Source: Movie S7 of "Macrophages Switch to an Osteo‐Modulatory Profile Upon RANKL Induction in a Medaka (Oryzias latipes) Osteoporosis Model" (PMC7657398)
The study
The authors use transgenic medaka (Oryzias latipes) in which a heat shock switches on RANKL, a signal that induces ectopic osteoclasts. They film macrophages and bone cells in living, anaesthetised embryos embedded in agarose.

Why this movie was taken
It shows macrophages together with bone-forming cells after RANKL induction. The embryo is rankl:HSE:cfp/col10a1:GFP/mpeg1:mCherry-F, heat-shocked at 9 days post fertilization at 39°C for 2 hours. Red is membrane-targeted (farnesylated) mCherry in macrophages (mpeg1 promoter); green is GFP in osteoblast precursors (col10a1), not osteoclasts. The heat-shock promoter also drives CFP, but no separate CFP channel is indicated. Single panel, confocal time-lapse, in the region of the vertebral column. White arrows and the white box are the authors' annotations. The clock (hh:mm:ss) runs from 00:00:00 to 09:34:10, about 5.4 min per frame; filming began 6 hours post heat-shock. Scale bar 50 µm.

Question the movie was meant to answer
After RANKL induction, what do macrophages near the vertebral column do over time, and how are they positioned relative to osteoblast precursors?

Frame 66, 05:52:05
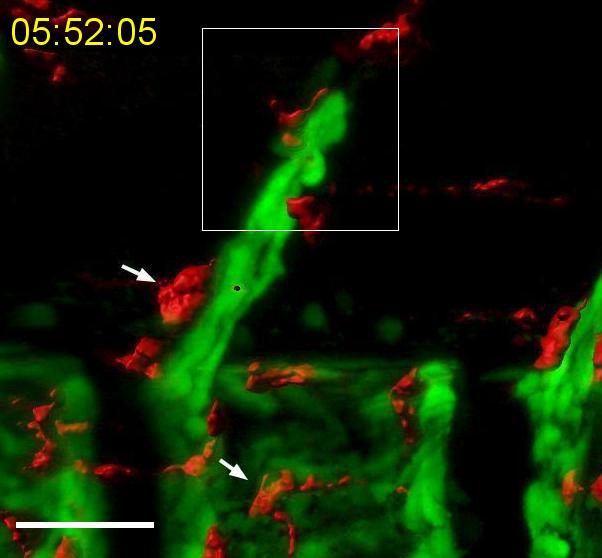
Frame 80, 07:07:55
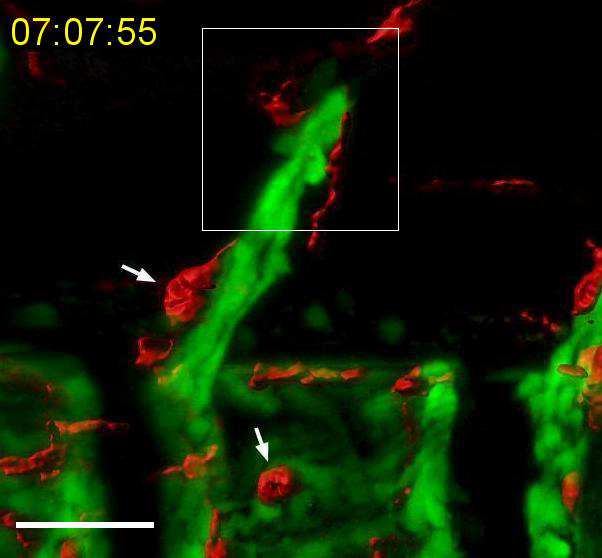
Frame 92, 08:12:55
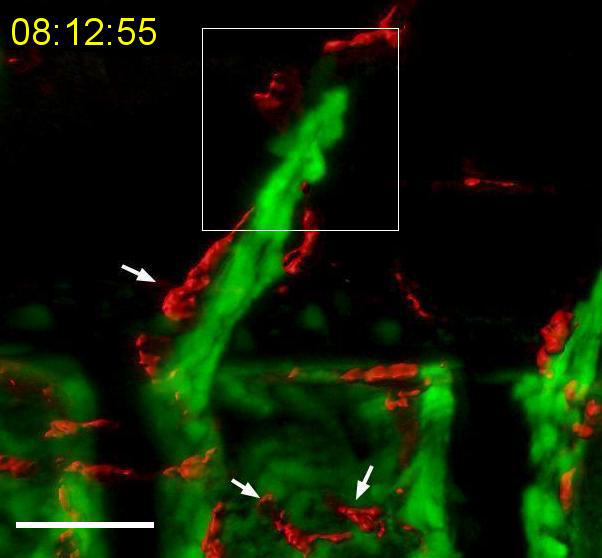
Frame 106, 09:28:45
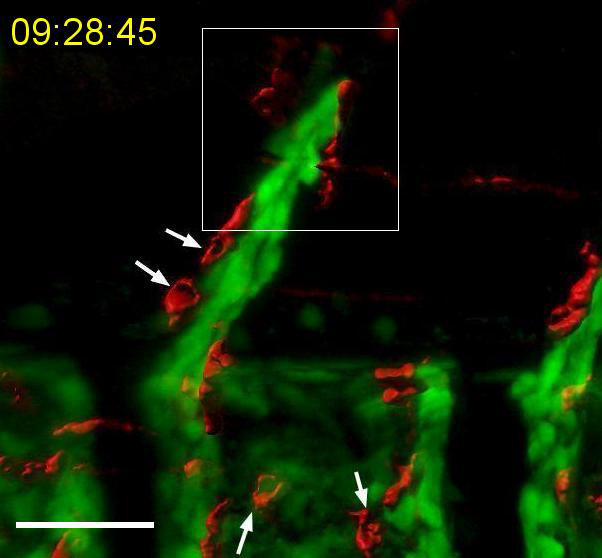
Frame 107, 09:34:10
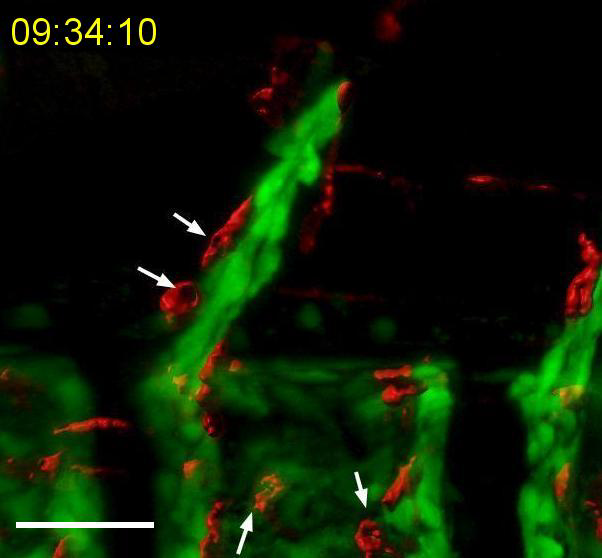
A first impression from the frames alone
Presumed sister macrophages stay joined for nearly four hours, then part with contrasting forms. Seen: after furrowing at 04:52 the two bodies stay pressed together. The upper one then draws out along the osteoblast precursors from about 07:02, the link thins by 08:34 and a gap is open by 08:45. The lower one stays rounded and in place while the upper is slender and bone-aligned. The tip pair parted within about 15 minutes and the vertebral pair lost its bridge within about 35. Inference: late abscission, retained adhesion or an incomplete division could hold this pair together. One sister may inherit or meet a precursor cue that the other lacks. A binucleate or fusing state, relevant to osteoclast formation, is a more speculative reading of the long association.

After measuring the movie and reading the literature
Divided bone macrophage separates only after four hours
In one filmed cell, a macrophage beside a fish vertebral arch rounds up and pinches, but its two halves form a single outline for almost four hours and visibly separate only after one half extends along the bone-forming cells; what held them together was not tested.

What cannot be tested comes first: the film has no label for nuclei, midbody, shared cytoplasm or fate. It can show when outlines separate, not when a division finished. The long delay is one cell in one fish, 1 of 2 marked divisions measured.

After RANKL induction, macrophages gather on the neural arches and vertebral bodies, and the authors say some multiply there, citing this movie. The arch-base cell is one they mark. It sits beside a strip of osteoblast precursors with a thin process already reaching the strip. At about 04:41 it is a compact ball; at 04:47-04:52 it lengthens to about 22 µm and pinches. A dark streak crosses it then, so the pinch at 04:52, not the deeper cut at 04:47, is the safer evidence.

The next hours are less clear than the first reader wrote. The waist widens from 5.9 to about 8 µm within three frames, then narrower waists come and go near the same place. Signal between the halves is no lower than inside the undivided mother. That measure drops sharply at the real gap but misses the visible pinch at 04:52, so it cannot decide between two pressed sisters and one binucleate cell.

The upper half does not start extending at 07:02. It lengthens gradually, with about 15 µm of reach by 05:30 and at least 28 µm by 08:00. The link thins, flickers at 08:18-08:40 and is gone from 08:45 to the end, almost four hours after the pinch. The authors switch from one arrow to two at that frame. The vertebral-body macrophage goes from pinch to separate outlines in about 16 minutes, but its halves move apart at once. One slow and one fast case cannot show that the delay is abnormal or that movement causes parting.

The plainest reading is a normal division whose daughters lingered in contact until the bone-contacting one moved off. Position alone explains the unequal shapes. The main rival is furrow regression: RANKL-treated mouse precursors can fail cytokinesis in their first day and some binucleate cells divide later. The off-furrow final gap hints at this; the recurring waists speak against it. Migration traction can also complete abscission late in cultured fibroblasts.

No usable repeat was found in S1-S4. The division is in the source paper and its late separation is annotated by arrows; I found no discussion of the delay. What remains is a single in vivo example of a known kind. A nuclear label in this line, filmed between 05:00 and 08:45, would settle it.

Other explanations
1. Furrow regression to a binucleate cell, then late division or fission, about 15%. For: waist widens within about 15 min; saddle like an undivided cell; split off the furrow; published for RANKL-treated mouse precursors. Against: waists recur near the furrow, the saddle measure also misses the frame-55 pinch, and no nuclei are visible.
2. Delayed abscission through a retained cytoplasmic bridge, about 14%. For: thin flickering link at 92-97. Against: seen only as the halves draw apart; it could be a retraction fibre or overlapping edges.
3. Two unrelated cells, or no division, about 5%. Against: single round body at 51-53 and the authors' marking. For: the streak contaminates frame 54, relative neck depth is no deeper than at 48-49, and another macrophage lies just below.
4. Inherited fate difference, about 3%. No marker; pre-existing bone contact is enough.
Artefact for the late gap itself: unlikely. It lasts 10 of 10 final frames and appears at three thresholds in the frames checked. Green-channel registration gave shifts up to 8.5 px and a 12-px outlier at frame 98 that cell positions do not follow.

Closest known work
Nearest: PMC4751386 (opened). RANKL-treated mouse precursors imaged every 5 min with a Fucci nuclear reporter show incomplete cytokinesis within the first 24 h; some binucleate cells later complete cytokinesis. Same: RANKL, precursors, early window, late success. Differs: culture, nuclei visible. Left as new: only one in vivo fish example of a long interval, in which incomplete cytokinesis is not shown.
PMC5823655 (opened): fibroblasts halted in suspension then re-plated part over hours by migration traction; normal adherent cells take 2-3 h. Differs: cell type, culture, prior detachment.
PMC7938889 (opened): mouse osteoclasts fission into motile daughters under RANKL in vivo. Differs: mature polykaryons; here a rounded macrophage at about 11-15 h post heat-shock.
PMC7657398 (source, opened): macrophage multiplication in this same movie.
PMC4770141: search hit only, not opened.

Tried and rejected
Single-threshold component count as the only test: arrows, box line and streak break the mask, so three thresholds and a saddle ratio were added. Saddle ratio as proof of one or two cells: it has no power at 57-88 and misses the frame-55 pinch. Relative neck depth as furrow detector: the unrounded mother at 48-49 scores the same. Area before and after division: the threshold-60 mask often merges with the neighbour. Tip pair as timing control: its round body (51-54) and departing body (57-58) overlap other red signal, and the authors' box there is captioned as interaction, not multiplication. S2 searched for an arch division: none resolvable in the sampled frames.

